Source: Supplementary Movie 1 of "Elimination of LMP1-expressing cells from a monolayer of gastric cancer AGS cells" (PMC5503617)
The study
The authors stably express LMP1, an oncogenic membrane protein of Epstein-Barr virus, in the human gastric cancer cell line AGS, mix these cells with AGS cells lacking LMP1, and test how the two populations affect each other in culture.

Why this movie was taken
It follows live LMP1-expressing cells in a mixed culture. AGS-EGFP/LMP1 cells were mixed with unlabelled, LMP1-negative AGS cells at 2:98, seeded on a glass-bottom dish and incubated 12-24 h until a monolayer formed. Green is EGFP, which marks the LMP1-expressing cells; it is a cell label and does not report LMP1 level or location. The grey image (apparently transmitted light; the paper does not specify) shows all cells. Single panel, no drug treatment mentioned, filmed in an incubator fluorescence microscope. One image every 5 min, 50 frames; the printed clock (read as h:min:s) runs from 00:00:00 to 04:05:02. No scale bar is given.

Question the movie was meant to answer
How does an LMP1-expressing cell behave over time, in shape and position, when its neighbours are LMP1-negative?

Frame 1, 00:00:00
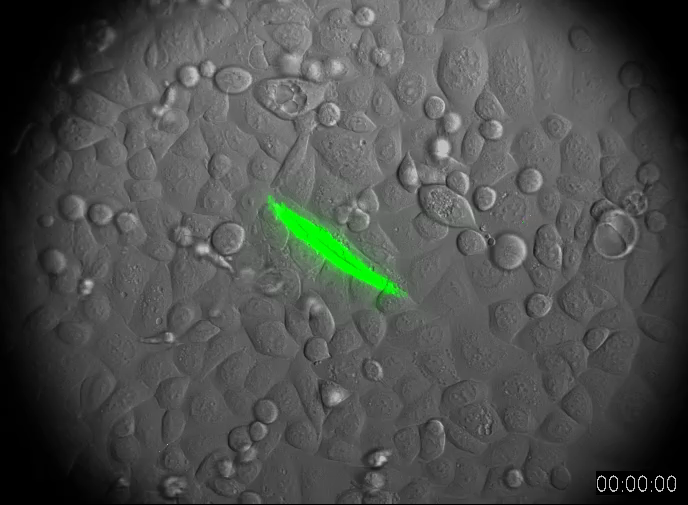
A sheet of human gastric cancer cells (AGS) surrounds one EGFP-labelled cell that carries LMP1, and the experiment asks how that cell shapes and positions itself among LMP1-negative neighbours. LMP1 is known from other work to act like a permanently switched-on TNF-receptor family member: it clusters in membranes without ligand and drives NF-κB, JNK and PI3K signalling, which can alter actin, adhesion and motility. A cell in a monolayer normally balances its own cortical tension and substrate adhesion against its contacts with neighbours, so a signalling difference between adjacent cells could disturb that balance.

At the start, most neighbours are flat, polygonal and closely packed, while rounded cells sit on or in the sheet; these could be mitotic, loosely attached or dying. The EGFP cell is instead a long, narrow spindle spanning several neighbours, with ragged tips that suggest thin protrusions or adhesions at both ends. It is therefore well spread along one axis, with no obvious single leading edge. Whether it is squeezed between its neighbours or partly lies over or under them is unclear, because the saturated EGFP hides its thickness. LMP1 may cause this elongation, but one still frame cannot show that, and some unlabelled cells are also elongated.

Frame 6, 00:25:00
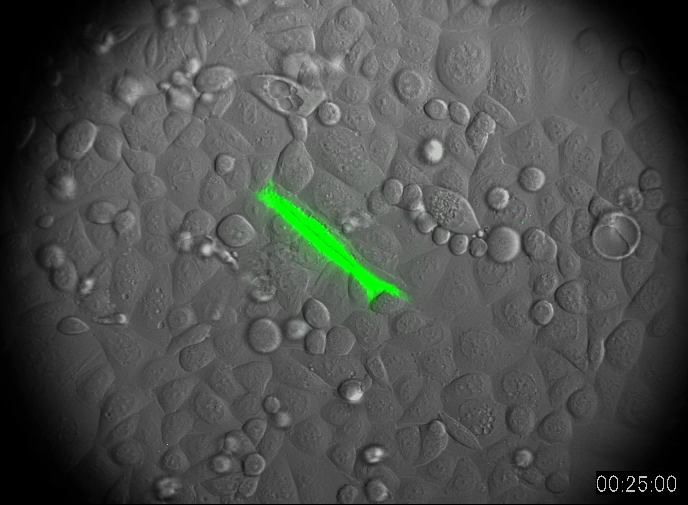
The LMP1-expressing cell is remodelling its ends while one of them stays anchored in place. By about 10 min it puts out a thin side branch from one tip, along the flank of a small unlabelled neighbour. Over the next 15 min this branch thickens, so the tip becomes a fork cradling that neighbour, while the shaft behind it narrows. The forked end holds its ground, whereas the opposite tip broadens slightly and creeps outward, making the cell about 7% longer by 25 min. The cell therefore stretches rather than migrates.

This pace fits actin-driven protrusion stabilised by new adhesions, with cytoplasm probably flowing into the fork and tension between the two ends keeping the shaft taut. The cell may be probing for a path around the obstacle; whether LMP1 drives this cannot be judged without a labelled control lacking LMP1.

Some rounded neighbours prove to be mitotic: beside the large granular cell, at least one pinches into two by about 15–20 min. The sheet is therefore still proliferating, and its local packing is changing around the EGFP cell.

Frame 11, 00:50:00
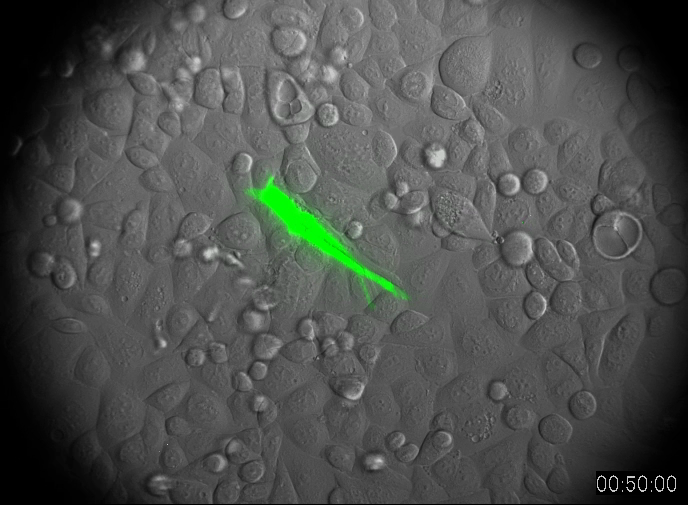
The LMP1-expressing cell abandons its fork and begins to polarise toward the opposite end. The fork is still thick at 30 min, but by 35 min its side branch has collapsed to a faint strand and the main prong has narrowed. The strand persists to 50 min, much like a retraction fibre held by a remaining adhesion. My earlier idea that adhesions stabilised the fork therefore holds only in part: they may have anchored its tip but did not maintain a broad protrusion.

From 35 to 50 min, the cell body widens toward the other end, which splays into two short points beside a rounded unlabelled cell. Cytoplasm has probably been driven there by contraction of the narrowing side, perhaps through actomyosin. The thin tip barely moves, so this is redistribution between anchored ends rather than clear migration. It could precede tail release or simply be another reversible probe.

Neighbours also change shape: a rounded one beside the shaft flattens, exposing its nucleus, so local packing forces may contribute alongside any LMP1 effect.

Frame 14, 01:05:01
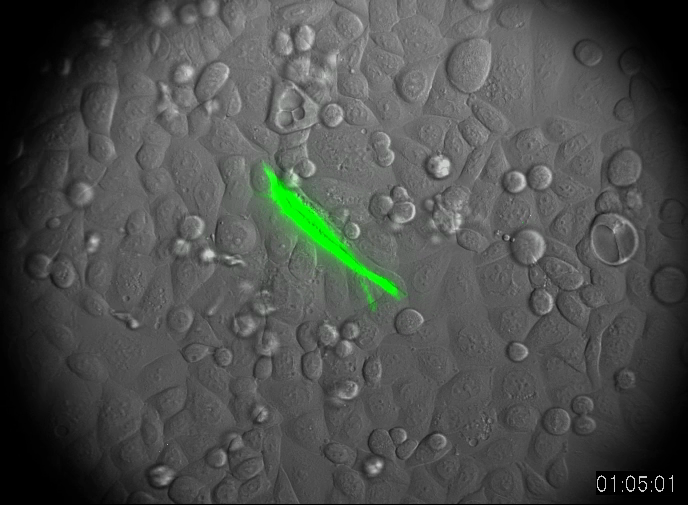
The LMP1-expressing cell resolves its splayed end into one protrusion: the sideways point withdraws between 60 and 65 min while the other lengthens into a taper between unlabelled neighbours. Competition between protrusions for actin and membrane, or loss of an adhesion, could produce this switch. The broad end also slims, so the polarisation I described at 50 min was not sustained. At the opposite end, the main tip stays nearly in place and the fading side strand regains width, with a small flared foot. It is therefore probably a live, still-attached process rather than just a retraction fibre. The cell is still exploring without moving its body.

The unlabelled neighbour touching the lengthening tip divides: it is a single round cell at 55 min, is cleft in two by 60 min, and forms two separate small round cells by 65 min. Rounding and cleavage in direct contact with the tip could alter both the space available and the local adhesions just as the protrusion switches, although timing alone does not show cause. Farther off, a granular unlabelled cell withdraws its pointed end and rounds by 55 min, then blebs vigorously by 60 min, probably apoptosis. It does not touch the EGFP cell, so nothing here ties its death to LMP1. Other rounded neighbours also divide, so division and probable death both reshape the sheet.

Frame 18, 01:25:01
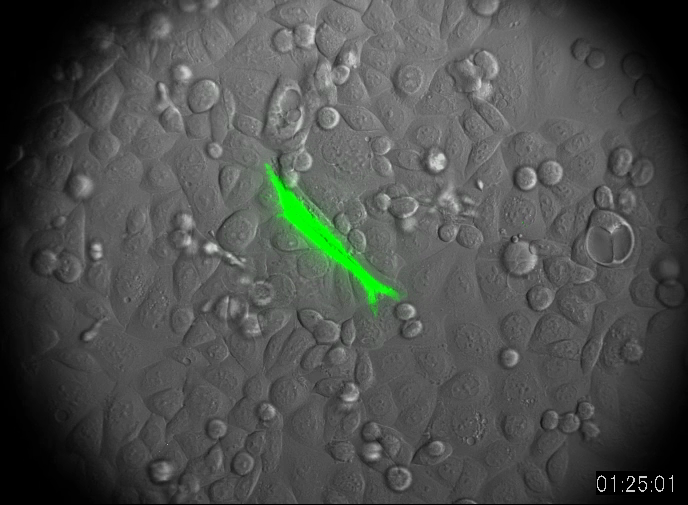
The LMP1-expressing cell rebuilds the fork it seemed to have abandoned. Its thin side strand still reaches the old contact site, swells at the foot by 75 min, then thickens back toward the shaft and becomes a solid prong by 85 min. The surviving strand probably kept an adhesion and a cytoskeletal track along which cytoplasm could refill and actin could reassemble. This supports a live process and corrects my 50 min reading: the fork was paused, not lost. The main prong persists, while the opposite tip stays put and narrows as the body behind it broadens. The cell thus shifts its volume between fixed anchors, still without net migration.

Just beyond the fork, a rounded unlabelled neighbour divides in two by 85 min, too late to have triggered the regrowth. The blebbing cell breaks into spiky fragments, strengthening the case for apoptosis. Farther away, a very large oval cell that had already rounded is cleft into unequal lobes by 80 min and looks like three or more lobes by 85 min; an abnormal, perhaps multipolar, division is more likely than simple blebbing.

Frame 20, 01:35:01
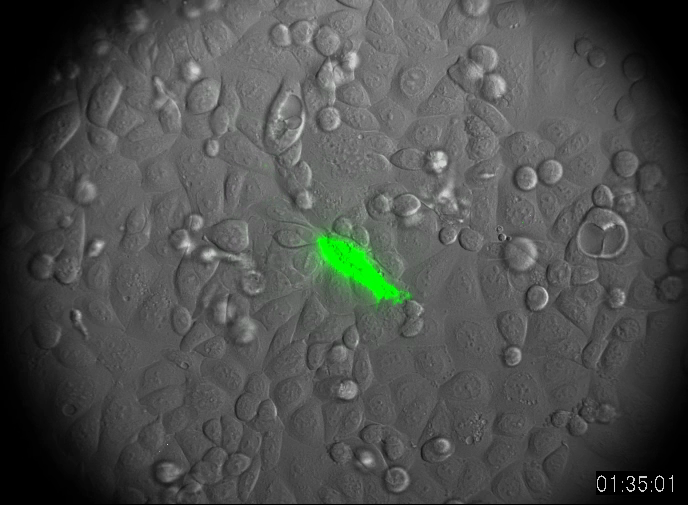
The LMP1-expressing cell has lost its hold at the end opposite the fork, and for the first time its body moves. Most of the shortening occurs between 85 and 90 min: that long tip vanishes from its old site and the cell loses about a third of its length, then shortens more slowly to 95 min as it thickens. This fast-then-slow recoil fits adhesion failure in a cell already under tension, followed by actomyosin contraction and probable recycling of surplus membrane. A faint EGFP speck at the old tip site may be a fragment left on an adhesion.

The fork end keeps its grip, creeps slightly forward against the newly divided pair, and merges its prongs into one ragged edge by 95 min. It now behaves as the front, so the opposite polarity I suggested at 50 min did not set the direction of movement. Small neighbours shift along the vacated path and tapered ones point toward the new rear, suggesting contacts dragged them. Migration is likely, but early rounding or extrusion remains possible.

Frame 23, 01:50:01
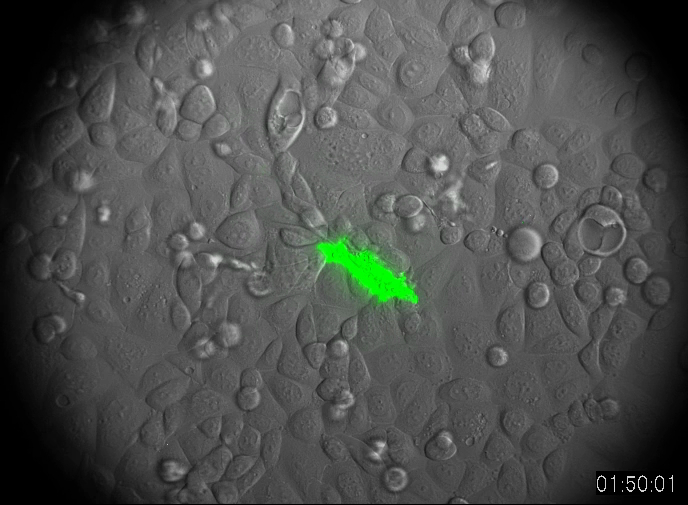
The LMP1-expressing cell resumes a slow, inchworm-like advance and then partly stalls. By 01:40–01:45 its front has crept a little farther between the neighbours and its rear has moved up behind it. The bulk of the cell has passed from the rear half into the front half, probably pushed by rear contraction. Between 01:45 and 01:50 the front barely moves, while the rear re-extends as a narrow, blunt foot close to its 01:35 position, so little net displacement of that end remains. The cell stays elongated with ragged edges, which weakens the rounding or extrusion alternative I raised at 01:35.

The recently divided pair at the front becomes flatter and less distinct, perhaps respreading or partly hidden by the EGFP cell. Behind the rear, a chain of small unlabelled cells shifts and stretches toward it, and several cell edges converge there. They may be pulled through adherens contacts or be crawling into vacated space; the re-extension suggests that the rear is still tethered or still protrusive.

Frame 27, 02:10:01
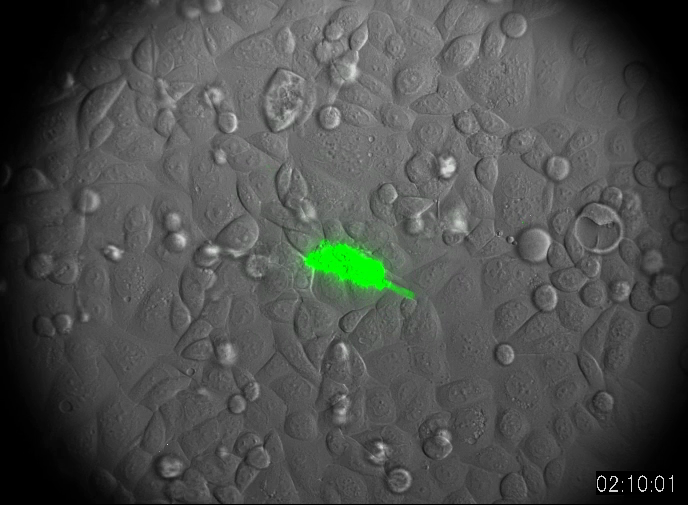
The LMP1-expressing cell reverses polarity, drawing its body back from the end I had called its front. That end stays broad and briefly re-forks by 02:00. Its side prong then withdraws, and by 02:10 only a thin stalk remains, its tip almost where it was at 01:50. Meanwhile the opposite end thickens and shifts slightly outward. A surviving tip adhesion, with the cytoplasm behind it squeezed out by actomyosin contraction, would explain this. The 01:35 detachment therefore did not establish persistent migration; the cell looks more like it is shuttling between anchors, and the stalk may now be a tail.

The chain of unlabelled cells leading to the thickening end also breaks. Its link to the large vacuolated cell thins by 01:55–02:00 and is gone by 02:05, after which the chain shortens toward the EGFP cell. This supports tension in the chain, although the source of the pull is unclear. The vacuolated cell broadens as its vacuoles shrink and disappear from view, probably emptying or collapsing.

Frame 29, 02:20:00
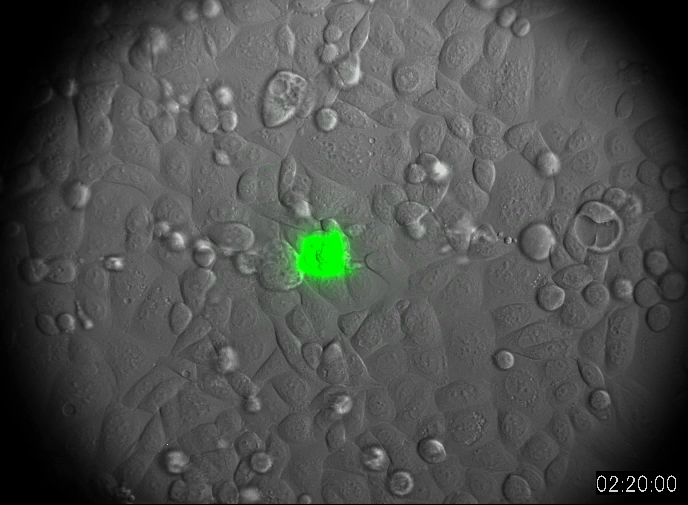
The LMP1-expressing cell releases its last long anchor and contracts into a compact, roughly square body, completing the reversal I described at 02:10. By 02:15 the body has drawn farther from the stalk's fixed tip, stretching the stalk into a longer, taut tail. By 02:20 the tail is gone, leaving only a faint stub on that side. The body has shifted toward the opposite end, whose outer edge barely advances. This order suggests that contraction built tension until the tip adhesion gave way, after which cortical actomyosin pulled the tail in. The broader EGFP halo may mean a thicker cell, so rounding for extrusion, division or death becomes possible again; shuttling between two anchors no longer fits.

The unlabelled neighbour at the leading side changes from flat to swollen, granular and bulging against the EGFP cell. Compression or loss of its own adhesion could explain this; early blebbing is possible, but contact and timing alone do not show that the LMP1 cell caused it.

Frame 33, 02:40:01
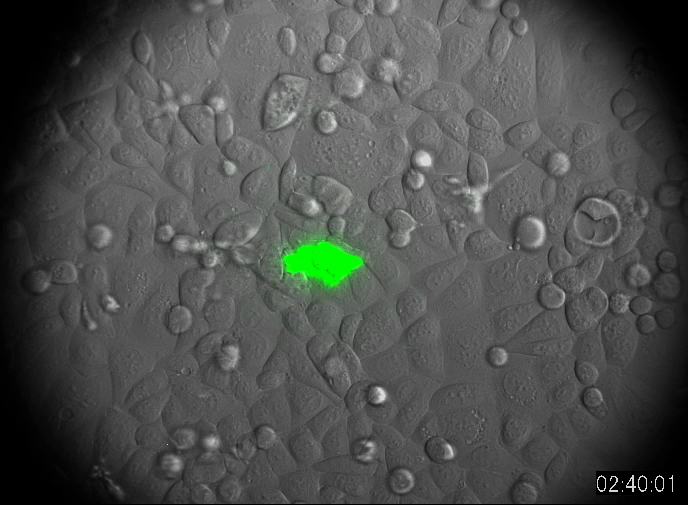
The LMP1-expressing cell respreads instead of rounding up, and it does so from both sides of its compact body. By 02:25 it pushes out a short point on the side where it had lost its tail. From 02:30 to 02:40 the opposite side also extends, giving a tapered diamond with its middle near the 02:20 position. Renewed actin protrusion with fresh adhesions, after the contraction relaxed, would fit. This argues against the extrusion, division or death I raised at 02:20; the compact shape now looks like a transient contraction, with no lasting direction chosen.

The swollen neighbour loses its smooth bulge and becomes partly hidden as the EGFP cell advances into its site, leaving a bumpy rim. It may be flattening, blebbing or being overlapped; engulfment cannot be inferred.

Just above the EGFP cell, a flat unlabelled neighbour draws in and thickens by 02:35–02:40. Farther off, the spiky remains of the probable apoptotic cell shift to a spindle-shaped neighbour between 02:25 and 02:35, probably pulled by surviving attachments.

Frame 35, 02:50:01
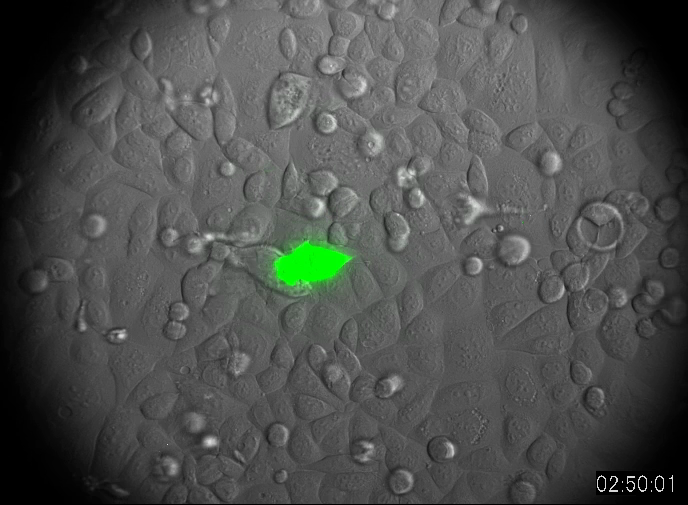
The LMP1-expressing cell makes a small coordinated step toward the side where the swollen neighbour lies. By 02:45 its middle thickens between two tapered points. By 02:50 the leading edge has advanced and the opposite point has drawn back, so the whole cell moves by about an eighth of its length while surrounding flat cells stay put. Protrusion and rear release now seem coupled, probably through actin assembly in front and actomyosin behind. This resumes the direction set at 02:10, although persistence is still unproven.

The leading-side neighbour replaces its bumpy rim with a smooth, tapered outline curving around the EGFP cell's front and pointing into the cell chain. This weakens the blebbing idea I raised at 02:20 and suggests respreading under pull or pressure.

The neighbour that thickened above the EGFP cell becomes two rounded bodies by 02:45, so that thickening was probably mitotic rounding. A more distant round cell elongates, then pinches in two by 02:50. Such divisions locally rearrange the sheet without requiring LMP1.

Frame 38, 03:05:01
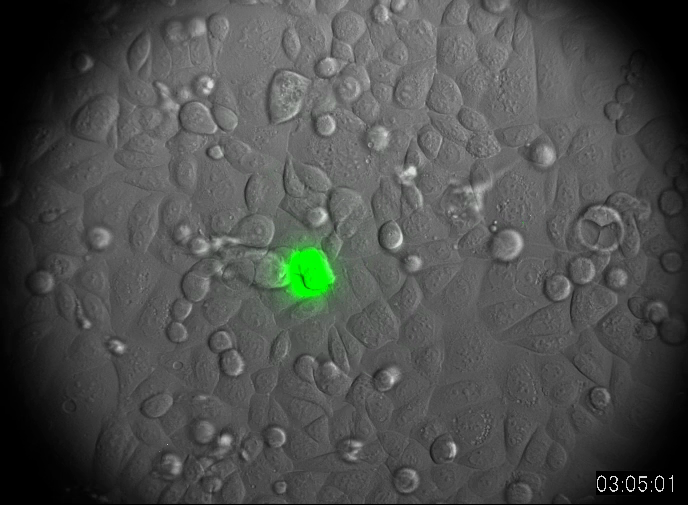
The LMP1-expressing cell loses its spread, polarised shape and rounds up almost in place, so the step I described at 02:50 did not become sustained migration. By 02:55 its tapered rear point has gone and its front has pulled back slightly, leaving a compact body that stays round, though increasingly lumpy, to 03:05. Most of the change takes under 5 min, which fits adhesion release followed by strong cortical actomyosin contraction. The wider EGFP halo suggests a taller cell, and curved transmitted-light edges within the signal suggest bulges or folds, possibly blebs, or an overlapping neighbour.

Extrusion, mitotic rounding and early death, which I set aside too soon at 02:40, are all possible again, as is another transient contraction; no separation into daughters is seen.

Neighbours fill or follow the retreat. The leading-side cell spreads against the rounded body, and of the recently divided pair, one cell flattens while the other tapers toward it, probably through contact tension or active crawling.

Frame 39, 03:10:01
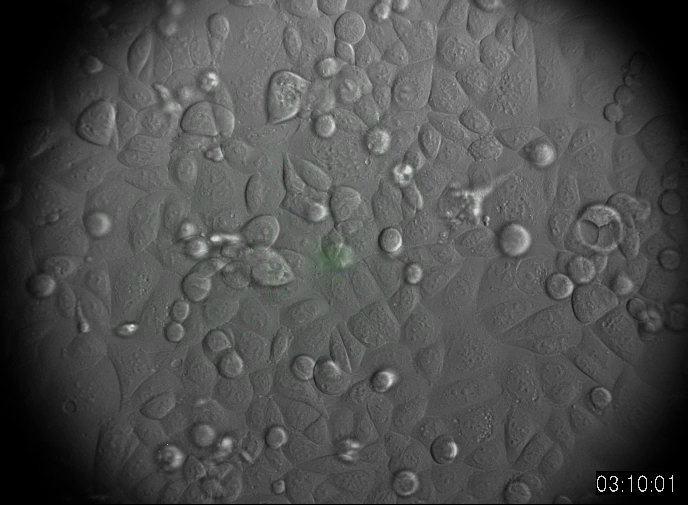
The LMP1-expressing cell abruptly leaves the focal plane of the sheet, most likely by lifting off it. Within 5 min its saturated, rounded body is gone, which rules out the simple transient contraction I left open at 03:05. Two signals remain. A weak EGFP haze now spreads over nearly twice the area of the halo seen at 03:05, reaching two to three rounded-cell diameters from the last position, mainly toward the leading side, where there was none before. The sheet itself stays equally sharp, so the focus did not shift. A bright cell raised well above the focal plane and drifting toward the leading side would cast such a haze. Lysis is less likely, because soluble EGFP should disperse well within the 5 min interval, but a rupture caught just as it happened would look similar. Nothing shows whether the cell is alive.

A compact, blurred glow also lies beside the former rear side, over the small tapered neighbour and a new blurred bump next to it. This could be a torn-off fragment left behind or part of the defocused cell.

The sheet shows no hole: a flat unlabelled cell with a visible nucleus lies in part of the vacated site. The EGFP cell was therefore probably already perched above its neighbours, or they closed in underneath very quickly. The leading-side neighbour now bears a pointed end facing the site, consistent with respreading or pull during the departure.

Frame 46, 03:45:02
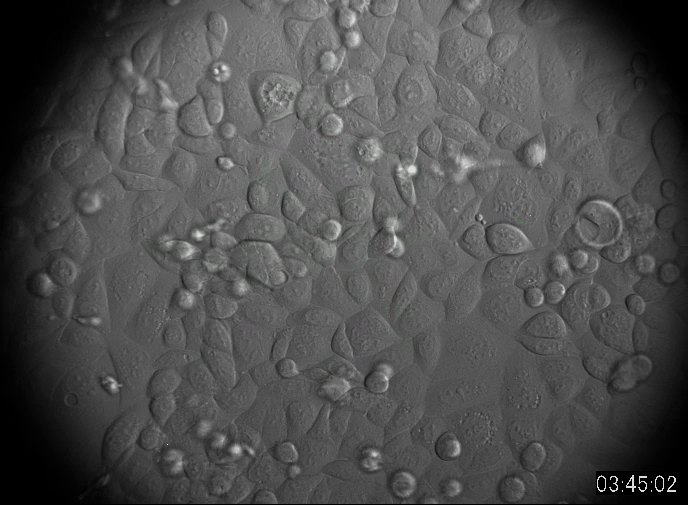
The LMP1-expressing cell does not return, and its neighbours remain joined as a continuous sheet across its former site. The broad EGFP haze is gone by 03:15, so the cell has probably drifted out of the imaged volume, which fits apical extrusion best. Lysis with EGFP leakage is not excluded, and nothing shows whether death came first. The compact glow falls to about a quarter by 03:15, but a very faint trace stays over the small neighbours at the site to 03:45, perhaps a membrane fragment left on, or taken up by, one of them.

The lumpy shape within the 03:10 glow had two parts. One is the tapered unlabelled neighbour, already there before the departure, which persists and flattens. The other, the blurred bump beside it, appeared together with the glow and fades by about 03:20–03:25, so it could be a scrap of the EGFP cell or a briefly swollen neighbour.

From 03:30, several cell edges meet near the site, somewhat like the closure left after extrusion in other epithelia, where neighbours seal the gap by crawling lamellipodia and purse-string contraction (PMC7810754). A long-pointed cell of the former chain withdraws its point between 03:40 and 03:45, perhaps as tension redistributes. On the leading side, the granular cell flattens and shows a round vacuole-like structure at its edge; it could be a vacuole or an overlapping small cell. It carries no distinct EGFP, so it is not evidence that this neighbour engulfed the LMP1 cell.

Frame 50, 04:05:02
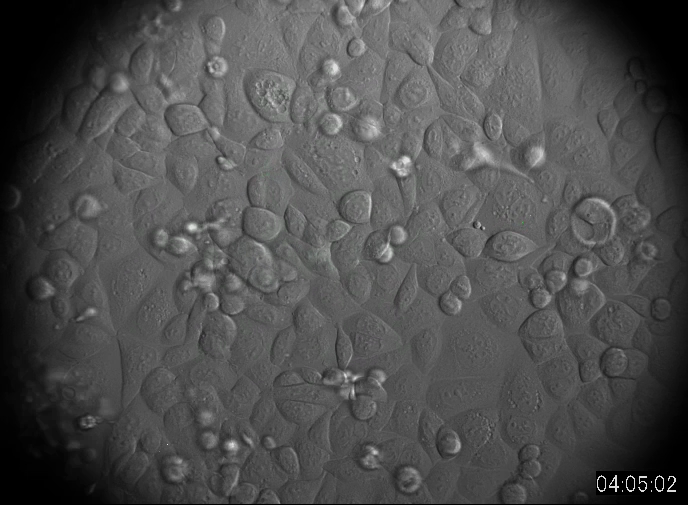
The LMP1-expressing cell stays gone, and its unlabelled neighbours keep its former site covered and continue rearranging. A very faint EGFP trace remains and moves with one flat neighbour among the converging cell edges. Although weak, it stands out from other areas of the sheet and stays local, so a residual fragment on or in that neighbour is more likely than an out-of-focus cell or background. The sheet shows no gap, so it is at least visually closed, although these images cannot test junctional sealing.

Beside the site, a flat neighbour with a visible nucleus draws in and thickens by 04:00, probably mitotic rounding, while the small rounded cell next to it respreads into a tapered shape by 04:05. Farther off, another flat cell rounds up and becomes two bodies by 04:05. These changes suggest that proliferation and cell spreading help maintain coverage. At the edge of the granular leading-side neighbour, the round structure enlarges and shows an inner nucleus-like disc by 04:05. An unlabelled cell lying over, under or inside that neighbour would fit; it has no distinct EGFP, so it is unlikely to be the lost LMP1 cell.

Overall, the LMP1 cell extended and retracted repeatedly without sustained migration, then rounded and abruptly left the sheet. Extrusion remains the best explanation, but lysis is not excluded, and one cell without an EGFP-only control cannot show that LMP1 was the cause.

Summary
AGS gastric cancer cells form a crowded, proliferating sheet in which each cell balances substrate adhesion and actomyosin tension against its neighbours. The EGFP-labelled LMP1 cell began as a long spindle spanning several neighbours. Until 01:25 it remodelled both ends with little movement of its body, stretching by about a seventh of its length and making a fork by 00:25, thinning it by 00:50 and rebuilding it by 01:25. Between 01:25 and 01:30 one end let go and the cell recoiled, losing almost a third of its length, probably under its own tension. It then shifted its volume, reversed polarity by 02:10, lost its remaining tail by 02:20, respread by 02:40 and took a small step by 02:50. By 02:55 it had rounded up, staying compact and increasingly lumpy to 03:05. Its bright EGFP body vanished by 03:10, when a weak haze briefly spread two to three cell diameters toward its leading side; the haze was gone by 03:15, leaving only a faint local trace. Unlabelled neighbours covered the site without a visible gap and kept rearranging to 04:05, while others divided, including one touching the LMP1 cell's tip at 01:00, and at least one probably died by apoptosis.

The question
The movie answers partly. It clearly shows that this LMP1 cell was unstable in shape and position: elongated and forked (00:00, 01:25), shortened with a tail (02:10), rounded (03:05), then absent (03:10 to 04:05). It moved only short distances, with reversals, before leaving the sheet's focal plane. Apical extrusion fits best: rounding came first, a wide haze like that of a bright defocused cell appeared for one frame while the sheet stayed in focus, the cell did not return and neighbours covered the site. The authors' legend says the same, describing extruded cells moving away above the monolayer. However, there is no side view, so lysis with EGFP leakage is less likely but not excluded, and nothing shows whether the cell was alive. In another system, normal epithelial cells make RasV12-transformed neighbours round, contract and eventually be extruded (PMC6548300), a similar sequence. With one cell and no EGFP-only control, this movie cannot attribute the behaviour to LMP1 or to its LMP1-negative neighbours.

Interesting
First, the cell regrew its side prong along a thin surviving strand to the same contact site. A retained adhesion may act as a short-term spatial memory. I am fairly sure of the regrowth, but not of the mechanism; imaging paxillin and F-actin, and cutting the strand by laser, would test it.

Second, the cell lost its long anchors in steps, by 01:30 and 02:20, respread, then retracted its points before departing. Progressive adhesion failure may prime departure. The order is clear, the causality speculative; traction force microscopy and ROCK inhibition, in LMP1 and EGFP-only cells, would test it.

Third, no gap was seen at 03:10, within 5 min of the rounded cell's last appearance, and a trace of EGFP stayed with a neighbour there. The cell may already have sat above its neighbours, perhaps from early on, or they closed underneath it very quickly, and it may have left a fragment behind. I am moderately confident that cover was rapid, but unsure which explanation holds; fast confocal z-stacks with labelled neighbour membranes, E-cadherin and a death reporter would distinguish these and reveal lysis.

